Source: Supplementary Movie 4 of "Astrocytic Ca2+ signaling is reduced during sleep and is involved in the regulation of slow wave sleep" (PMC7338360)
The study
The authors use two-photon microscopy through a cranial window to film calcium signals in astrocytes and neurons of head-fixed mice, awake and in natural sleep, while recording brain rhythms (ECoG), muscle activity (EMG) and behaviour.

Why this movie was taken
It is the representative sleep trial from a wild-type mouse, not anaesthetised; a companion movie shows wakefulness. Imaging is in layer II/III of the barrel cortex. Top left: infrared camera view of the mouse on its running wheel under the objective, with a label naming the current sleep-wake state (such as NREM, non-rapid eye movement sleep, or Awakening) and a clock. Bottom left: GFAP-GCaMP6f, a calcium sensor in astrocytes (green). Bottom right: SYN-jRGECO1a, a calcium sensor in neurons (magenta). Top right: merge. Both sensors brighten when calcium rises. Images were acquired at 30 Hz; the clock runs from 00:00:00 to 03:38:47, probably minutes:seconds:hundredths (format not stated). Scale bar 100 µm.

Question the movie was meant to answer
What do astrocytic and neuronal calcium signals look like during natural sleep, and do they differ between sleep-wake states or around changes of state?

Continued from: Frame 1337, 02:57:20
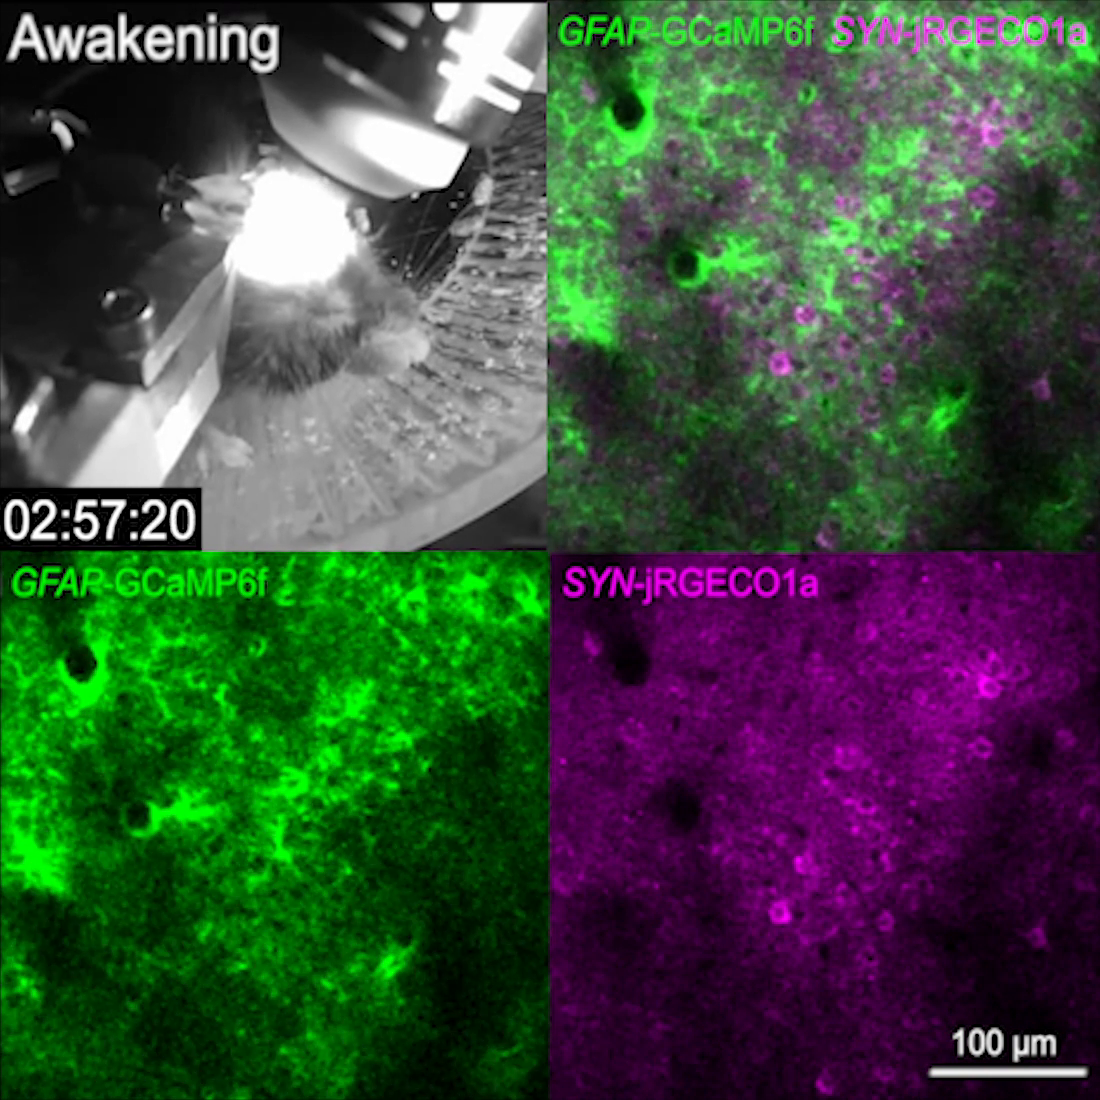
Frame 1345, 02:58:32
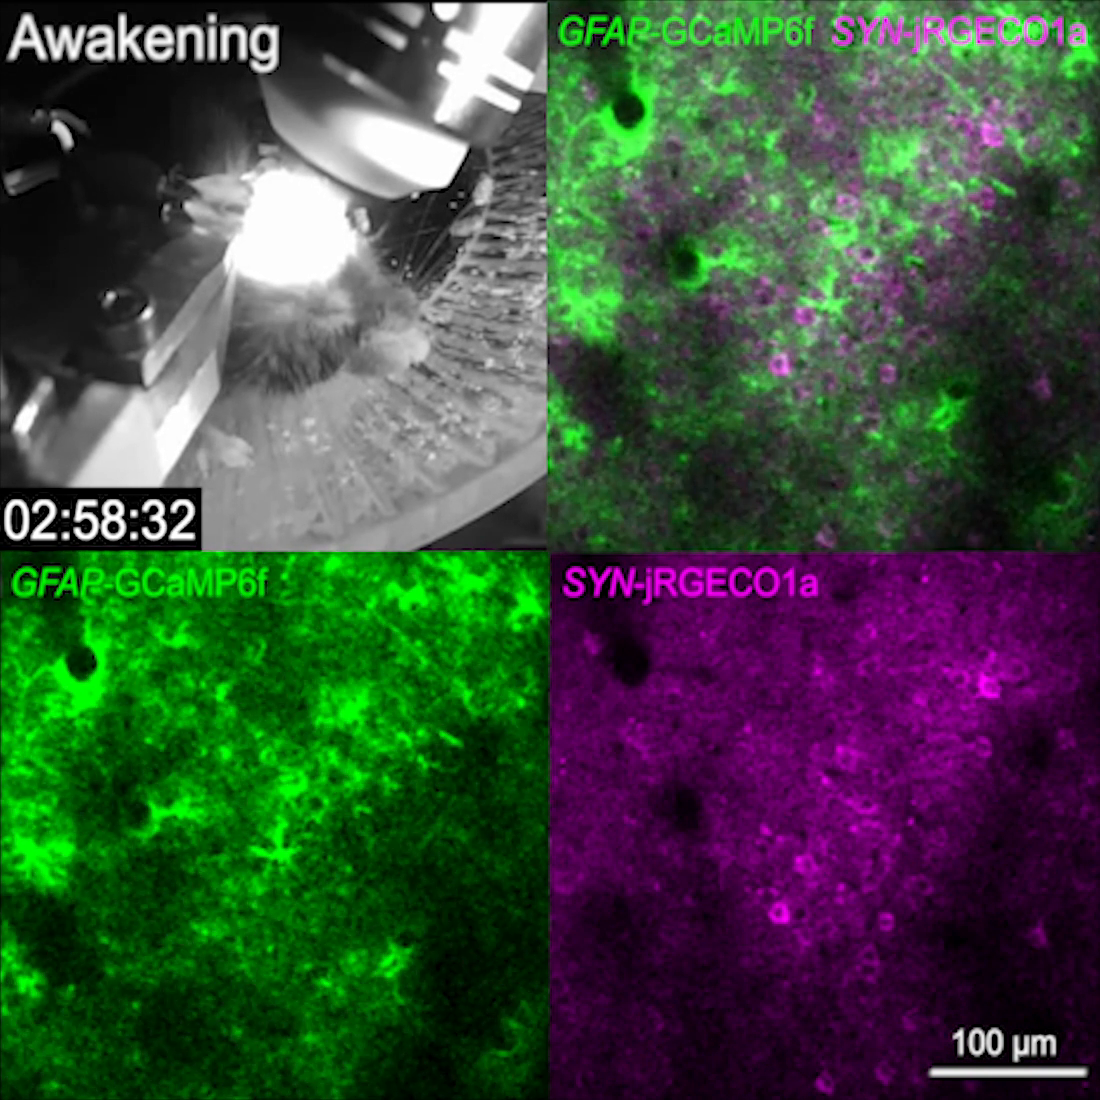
Astrocytes keep their arousal calcium high for another 1.2 seconds, and one probable cell body stands out. Below the central cluster, the hub sharpens step by step into a compact star with four or five tapering branches, the expected form of an astrocyte soma and its main processes. It sits at the centre of the arbor seen three seconds earlier. Its signal reached half of its final level about half a second after the first central processes and has been steady since, so it emerges mainly because the fine mesh around it is fading. Processes first and soma later is the order seen in other work during locomotion (PMC10278990), where calcium appears in distal processes and then reaches the soma. Most other responding astrocytes still show no clear soma.

Meanwhile the trunk to the second vessel narrows to a stalk and its endfoot signal falls by about a sixth, while the bundle beside the deeper vessel-like area peaks and the endfoot crescent on the first vessel is still rising. Each compartment therefore follows its own time course, probably set by local release and clearance. Neuronal rings and vessel outlines stay put, so focus contributes little.

Neurons show no population-wide surge, and the mouse remains visibly still.

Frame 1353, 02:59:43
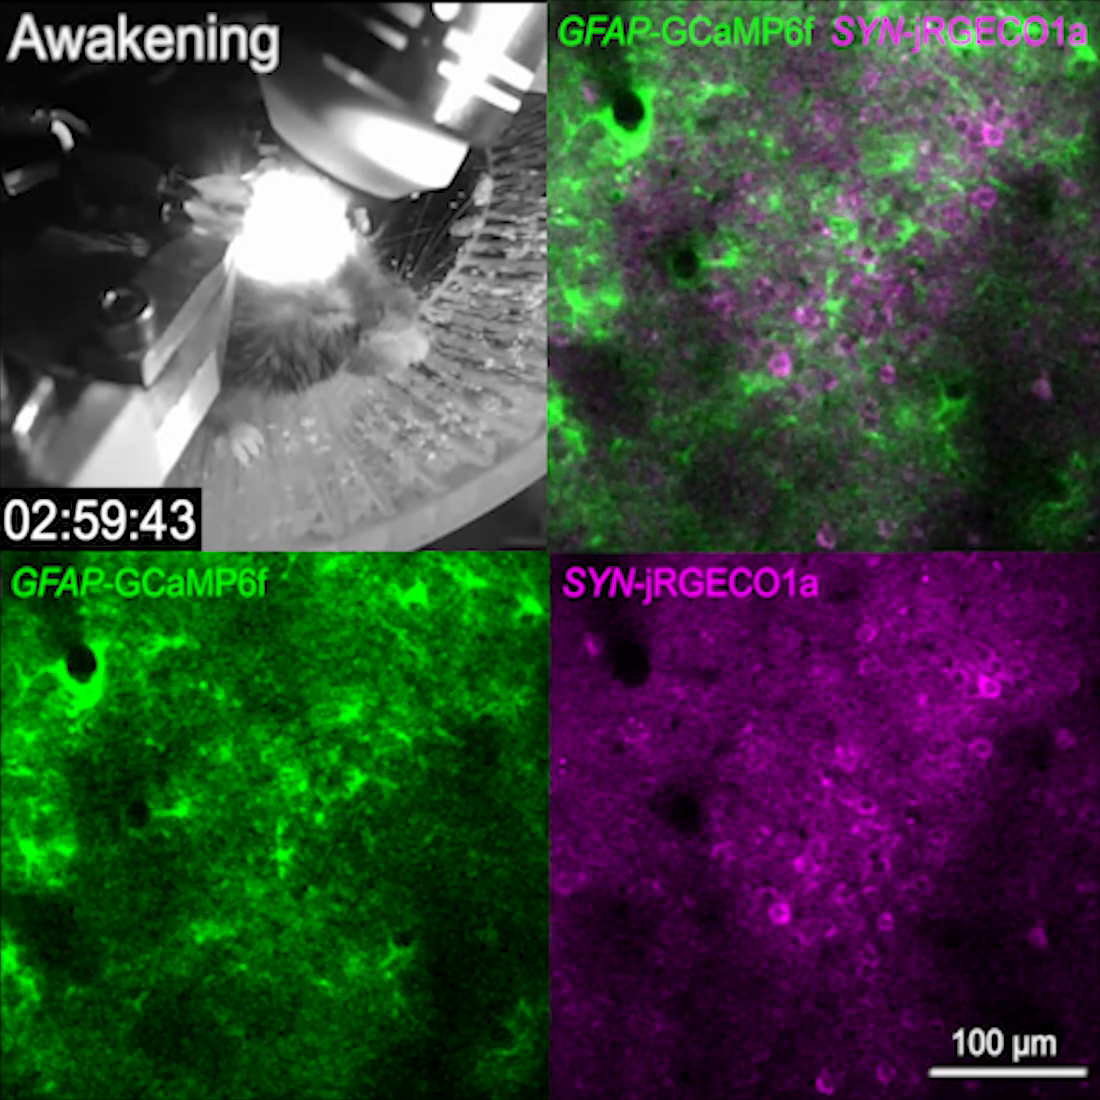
The astrocytes' arousal response begins to ease about six seconds after it spread across the field, with calcium signal falling most in branches and fine mesh. Over 1.2 seconds the mean rise drops from about 60% to 40% above the REM level: the solid patch below the first vessel breaks into separate clumps, central clusters dim, and the star below them loses its side branches. Pumps returning calcium to the endoplasmic reticulum or expelling it could explain this as IP3-driven release wanes. The endfoot crescent around the first vessel stays at about twice its resting level, through slower clearance or continued release. Neuronal rings and vessel outlines keep their positions, so the decline is not a loss of focus, and the jRGECO1a haze does not rise.

Apart from the slight whisker shift at waking, the mouse now moves visibly for the first time since the label changed: a paw on the wheel shifts between 02:59:20 and 02:59:43, and what may be another limb appears beside the mount. The astrocytic rise thus preceded limb movement by five to six seconds, supporting an arousal trigger over locomotion, although small muscle activity could have begun earlier.

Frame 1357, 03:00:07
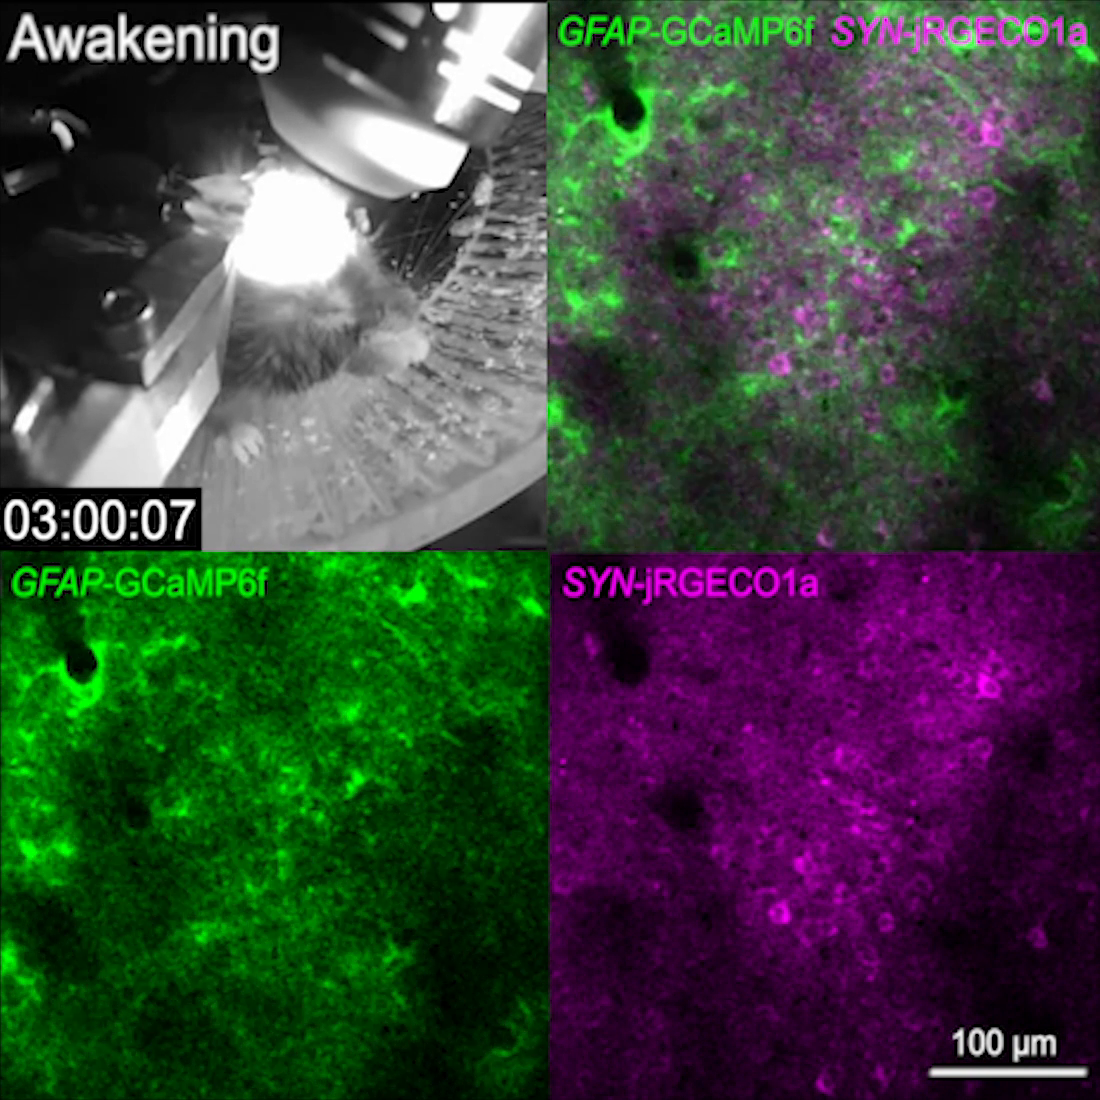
The astrocytes' arousal response falls fastest now, over another 0.4 seconds or so: the mean rise drops from about 40% to 30% above the REM level, roughly half of its plateau. The loss reaches the thicker compartments and vessel contacts that filled late. The stalk to the second vessel fades to a faint patch, and the star-shaped probable soma falls from about 1.8 to 1.3 times its resting level and is barely distinguishable from the mesh. The endfoot crescent around the first vessel thins a little but keeps most of its signal, at nearly twice rest, so it clears later than the soma. Calcium removal outpacing waning IP3-driven release would explain a decline in so many places.

The fall is quick for astrocytes, yet neuronal rings and vessel outlines do not change with it, so it is probably real clearance rather than a focal shift. The response is not over: clumps below the first vessel and in the central mesh stay bright, and the field remains brighter than in REM.

Neurons show no population-wide rise. The mouse holds its new paw position without obvious further movement, so the earlier shift has not brought a renewed astrocytic rise so far.

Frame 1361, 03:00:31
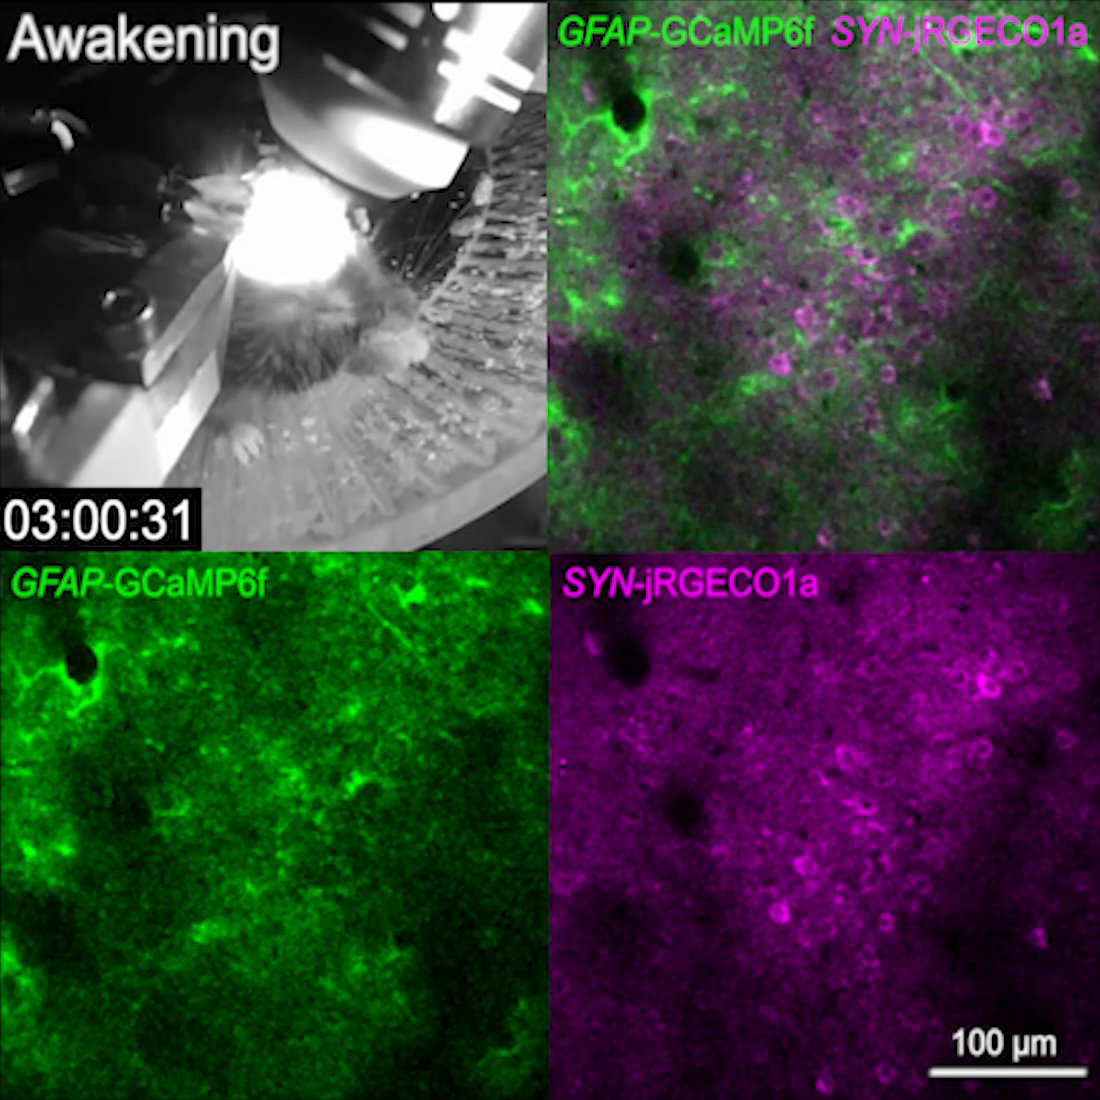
The astrocytes' arousal response continues to decline over another 0.4 seconds, from about 30% to under 25% above the REM level, with calcium still leaving the clumps that remained. Those below the first vessel shrink and dim a little, while the brightest central cluster stays at more than twice its resting level. This uneven decay suggests that each astrocyte compartment clears calcium at its own pace, set by its local pumps and any remaining IP3-driven release.

The endfoot crescent on the first vessel now joins the fall and resolves into a thin rim with fine branches, losing about a tenth of its signal. One of the long processes that was visible throughout sleep sharpens again. That is not new release: it stands out because the mesh around it fades, while neuronal rings and vessel outlines stay in place.

Neurons show no population-wide rise. The mouse keeps its position, and no second astrocytic wave has followed the paw movement.

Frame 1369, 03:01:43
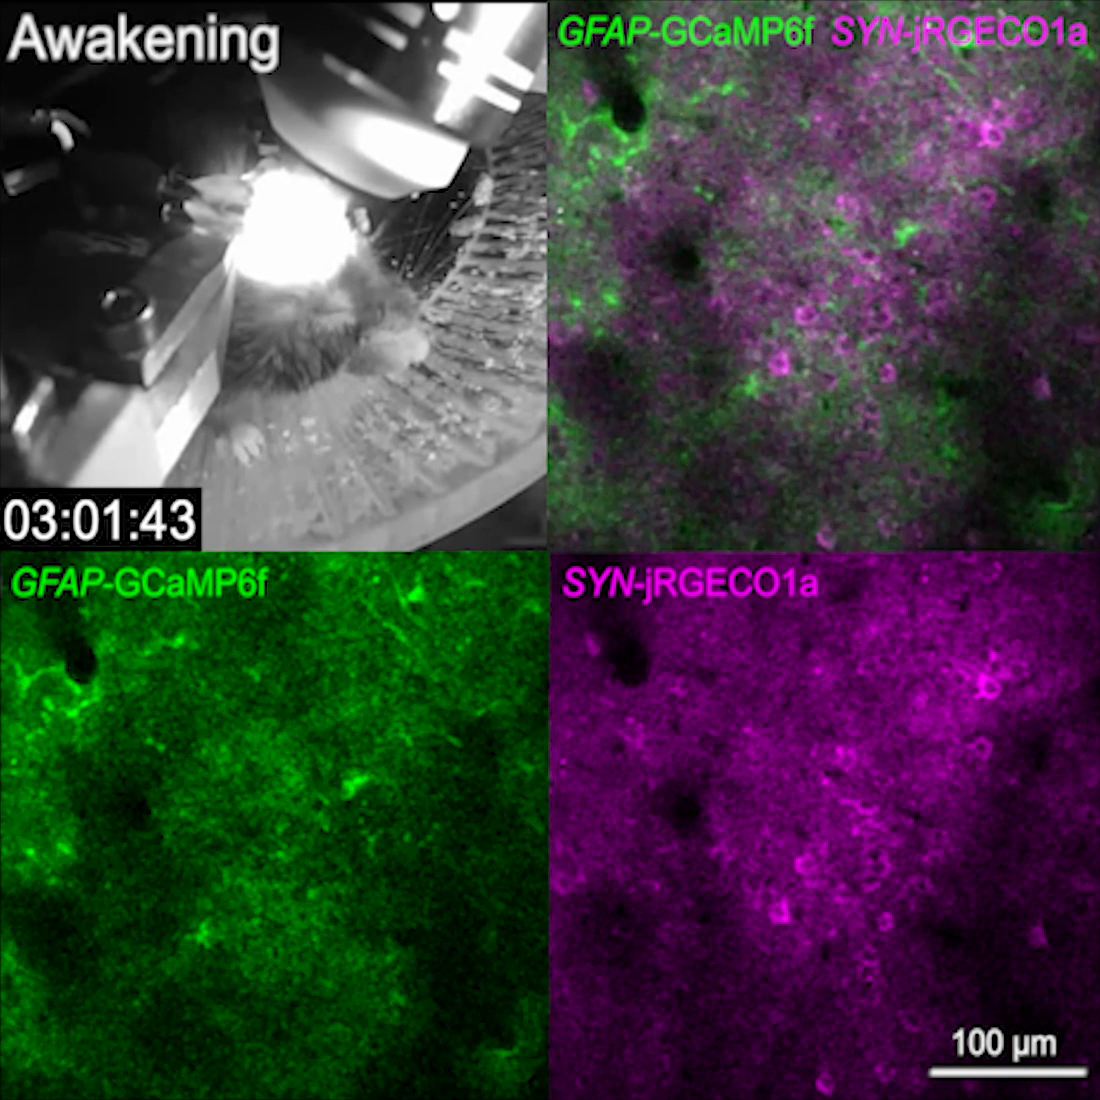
Astrocytes clear much of their remaining arousal calcium over another 1.2 seconds, about 8 seconds after the response spread across the field. The mean rise falls from nearly 25% to under 10% above the REM level: the fine mesh dims step by step across most of the field, the clumps below the first vessel shrink, and one of the two central clusters dissolves into diffuse signal. The jRGECO1a haze rises slightly instead, so a shared loss of focus cannot easily explain the decline. Pumps returning calcium to the endoplasmic reticulum or out of the cell are probably now outpacing release.

Clearance remains uneven. The other central cluster and a small hub lower in the mesh stay at more than twice rest, perhaps through residual IP3-driven release. The first vessel's crescent breaks into fragments and loses most of its remaining rise, so this endfoot clears a second or two after much of the mesh.

Neurons brighten together by a few per cent, within their usual range, without a surge. The mouse stays still under the Awakening label, and no renewed astrocytic rise has followed the paw shift about two seconds earlier.

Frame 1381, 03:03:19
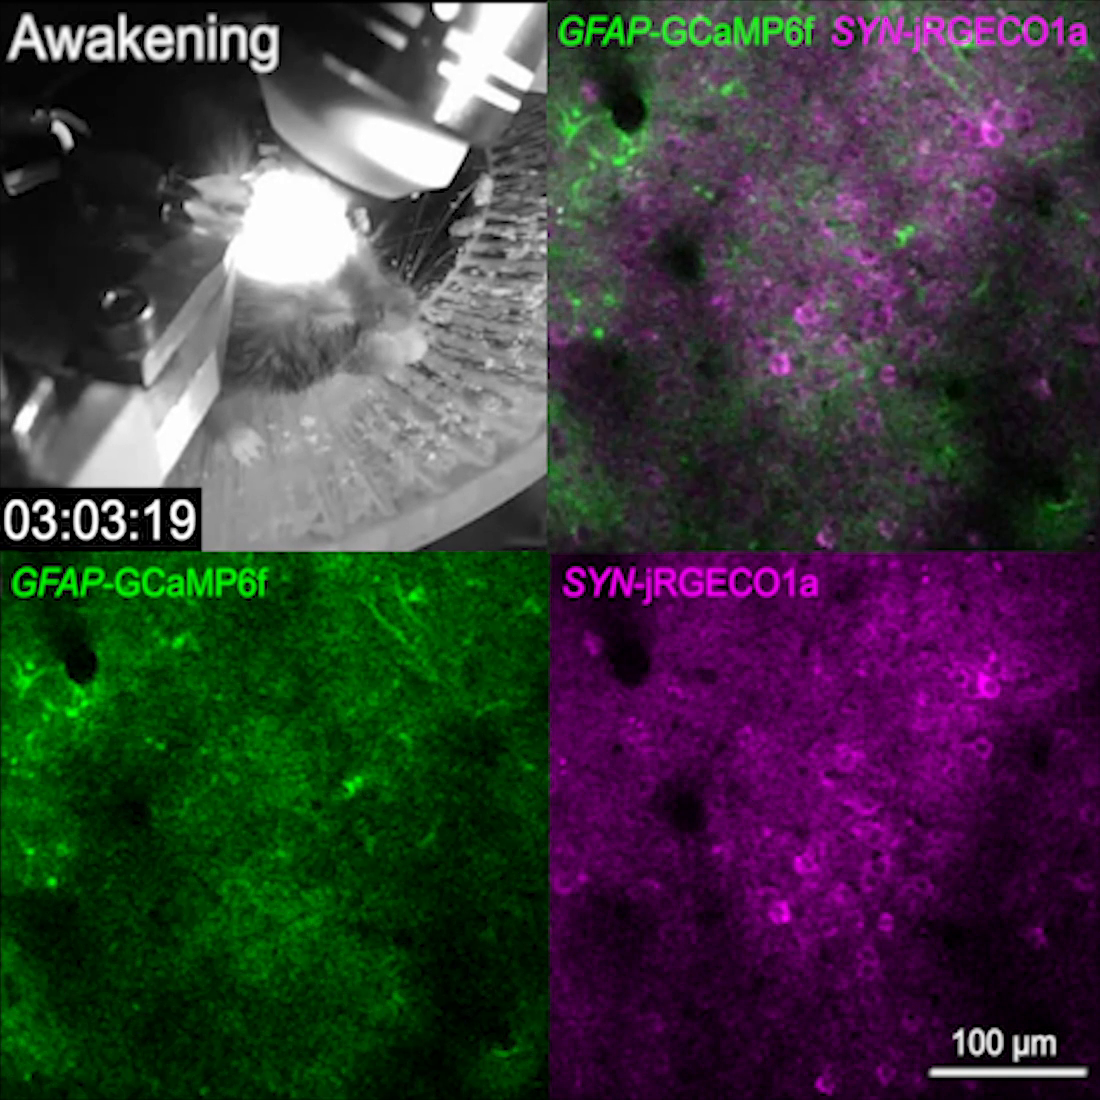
Astrocytes finish winding down their arousal response over another 1.6 seconds: about 9.5 seconds after it spread across the field, the mean signal is back at its REM level and only hotspots remain. The small hub lower in the mesh weakens by 03:02:07 and is nearly at rest by 03:03:19, along with the glow around it, while the remaining central cluster shrinks but stays at twice its resting level. Calcium there is clearly cleared or released under separate local control from the wave.

One compact spot below the first vessel brightens again to about twice rest between 03:02:31 and 03:03:19. It may be a microdomain signalling on its own, as in sleep. The long processes sharpen as the mesh around them dims, and the endfoot signal at the first vessel stays slightly raised.

Neurons show no population-wide surge. The mouse shifts its hindquarters and whiskers from about 03:02:30, with its paws in place, and no new astrocytic wave has followed so far.

